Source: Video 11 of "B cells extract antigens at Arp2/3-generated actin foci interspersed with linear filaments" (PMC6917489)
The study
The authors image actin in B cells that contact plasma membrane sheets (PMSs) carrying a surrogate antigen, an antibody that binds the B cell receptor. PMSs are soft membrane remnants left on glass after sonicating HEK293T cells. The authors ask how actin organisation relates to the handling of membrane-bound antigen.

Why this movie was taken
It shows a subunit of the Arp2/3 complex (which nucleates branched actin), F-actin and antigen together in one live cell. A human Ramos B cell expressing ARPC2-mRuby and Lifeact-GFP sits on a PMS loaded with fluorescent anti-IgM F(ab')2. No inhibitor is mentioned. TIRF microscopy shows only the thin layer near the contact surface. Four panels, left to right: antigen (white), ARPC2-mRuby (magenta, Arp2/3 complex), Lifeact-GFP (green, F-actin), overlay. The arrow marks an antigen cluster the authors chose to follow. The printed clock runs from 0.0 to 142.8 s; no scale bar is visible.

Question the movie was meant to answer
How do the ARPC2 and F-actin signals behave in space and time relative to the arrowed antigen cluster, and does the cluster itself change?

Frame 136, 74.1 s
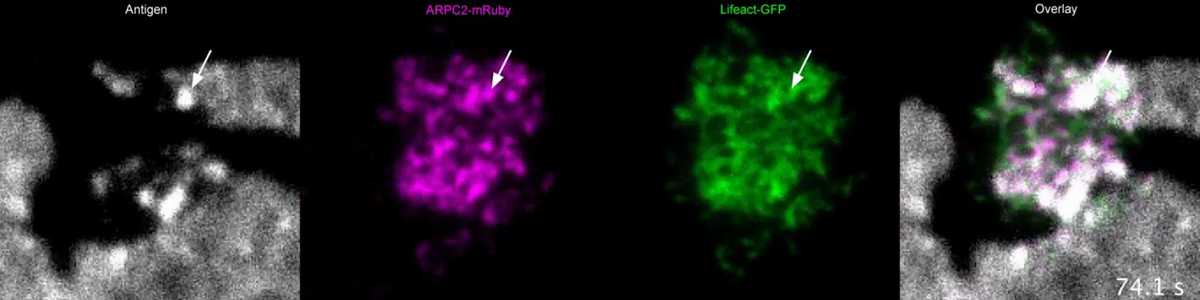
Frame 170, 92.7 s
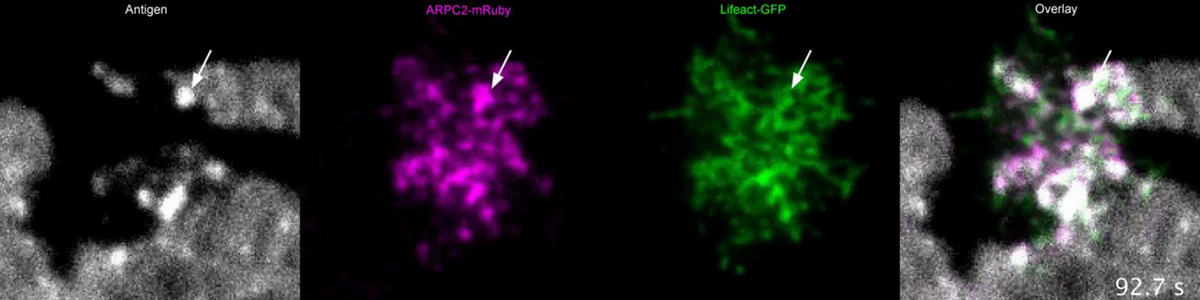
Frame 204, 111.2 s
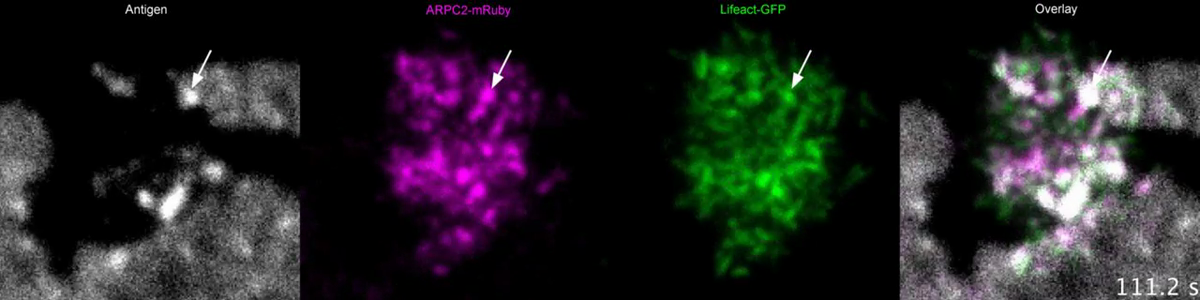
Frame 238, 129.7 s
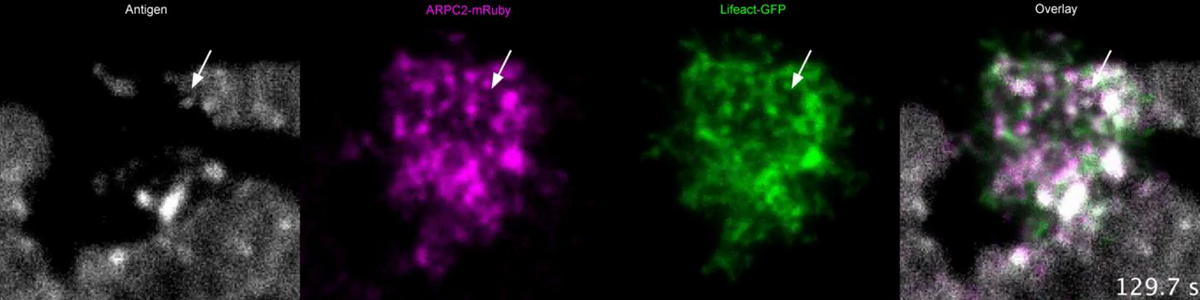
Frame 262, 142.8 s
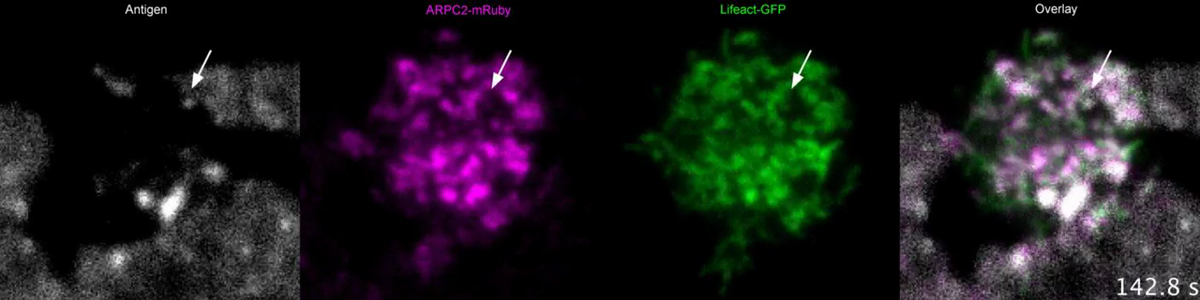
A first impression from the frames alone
The ARPC2 bar trails behind the antigen as it starts to move, as if actin pushes it along. Seen: at about 110 to 113 s ARPC2 stretches into a bar from the cluster toward the contact interior. From about 107 s the compact antigen slides the opposite way, toward the sheet. Inference: a bar behind a moving load is the geometry expected if branched-actin growth pushes the cluster, like a comet. Inward pulling by a contractile network should carry antigen toward the bar. The bar could also be a passive wake of a moving membrane, or membrane recoil could drive the motion. It is one cluster and one short slide.

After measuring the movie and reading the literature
Antigen slides to a growing Arp2/3 spot ahead
In one event in one cell, a clump of antigen slid sideways, but not in line with the Arp2/3 bar behind it, and most of the slide came after that bar had partly separated, ending beside another Arp2/3 spot that had been growing ahead; what moved it was not tested.

Everything here rests on one event in one cell, and the cause was not tested: that would need inhibitors or a membrane label alongside ARPC2.

B cells tear antigen from a soft membrane sheet. The first reader proposed that a growing Arp2/3 bar pushed one antigen cluster. The bar and the slide are real, but the push is not supported.

The ARPC2 bar joins the arrowed cluster at about 108-112 s. Between 105.6 and 129.7 s the antigen moves 24 px while the sheet shifts no more than 0.15 px. It is the largest move of 74 track segments.

Three findings argue against a comet-like push. A push along the bar would point to -51 deg, but motion is at +3 and then +24 deg, and cluster edges clear of the printed arrow agree. The cluster creeps at about 0.5 px/s while most nearly joined to the bar, and reaches 1.8 px/s after the link has weakened (saddle 1.00 to 0.56). A similarly tilted bar nearby carries almost no antigen.

The first reader missed an ARPC2/F-actin focus ahead. It is detectable from 103 s, stays within about 4 px and doubles in brightness, while the antigen closes from 27 to 5 px. Such a spot at a random endpoint is uncommon: 0.04% of draws, or 1.7% with looser limits and starts on an ARPC2 patch. From this start, 11 of 72 directions qualify, one block containing the motion. These tests were chosen after seeing the event.

Several results go against a simple pull from ahead. ARPC2 behind the cluster stays brighter until about 121 s. Of 9 segments moving at least 6 px, 8 have more ARPC2 behind at the start, though these are about 6 clusters, one recurs four times through tracker settling, and outward motion from the ARPC2-rich interior gives the same sign. The other 8 do not show a comparable focus ahead. Across movies the relation between actin offset and velocity is weak and mixed, and Video 12 leans to trailing.

Lateral capture by, or merging with, the leading focus is the best reading at about 40%. Passive carriage by the cortex follows (28%), then a push, mainly early (15%).

The source paper uses this movie only for colocalisation at uptake, but already reports merging foci and lateral pulling by elongating foci and fibres. None of the figures viewed plots this event. What remains new is one unreported slide into a neighbouring growing focus. A proper test would track many clusters with ARPC2 and a sheet dye, with and without Arp2/3, formin or myosin inhibition.

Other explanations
1) Passive carriage by reorganising cortex, about 28%. For: foci merge and split constantly (paper); the patch moves with the antigen. Against: no measurement excludes it; needs a cell-membrane label. 2) Push from branched actin behind, about 15%, mainly for the first ~6 px. For: bar and slow motion overlap; more ARPC2 behind until 121 s and in 8 of 9 moving segments at the start; a 2-3 px drift along about -64 deg at 90-97 s follows ARPC2 moving up the bar axis; raw, un-demeaned offset correlation is -0.073. Against: 54-75 deg misalignment, speed rises as the link weakens, antigen-free parallel bar; with static offsets removed ARPC2 is +0.057 within null or +0.074, slightly leading. 3) Partly apparent displacement from loss of the bulk (uptake or leaving the TIRF layer), leaving a mobile remnant, about 12%. For: normalised peak falls 426 to 244-256, a remnant stays near (188,103), early clipping. Against: one translating ridge. 4) Recoil of a local sheet tether, about 5%. Against: sheet shift <=0.15 px; a thin tether is not excluded. Drift or focus as the whole cause is excluded.

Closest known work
Nearest: PMC6917489 (source, passages and figures opened): same movie; lateral pulling by elongating foci and fibres, and merging foci, already reported. Left as new: a single antigen cluster ending at a second, growing ARPC2 focus as its link behind weakens, n = 1. PMC12936205 (passages opened): T cell receptor clusters move outward with anterograde actin waves via WASP, unaffected by CK666; differs in cell, waves, and not Arp2/3-driven. PMC6591008 (passages): Arp2/3 actin encages BCR-antigen clusters that move inward at the actin's speed. PMC10715734 (passages): N-WASP/Arp2/3 foci move centripetally with myosin; differs in inward, ring-scale contraction. Searches gave no closer title or opening.

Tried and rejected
Drift, whole-sheet recoil and repeated frames do not explain the slide. Arrow occlusion hiding motion opposite the bar: not seen at free edges. A general 'actin leads' or 'actin trails' rule: rejected. Demeaned correlation in the main movie is +0.057 within null or +0.074 just above null 0.050; raw is -0.073; Video 12 Lifeact is nominally trailing; six tests, non-independent samples. The positive control worked: an added trailing spot gave -0.093 and -0.222 in main-movie ARPC2. Segment check shows ARPC2 brighter behind at the start in 8 of 9 movers, so absence of any trailing tendency is not claimed. Arrowed cluster alone in the segment test: -0.03. No scale bar, so no micrometres.

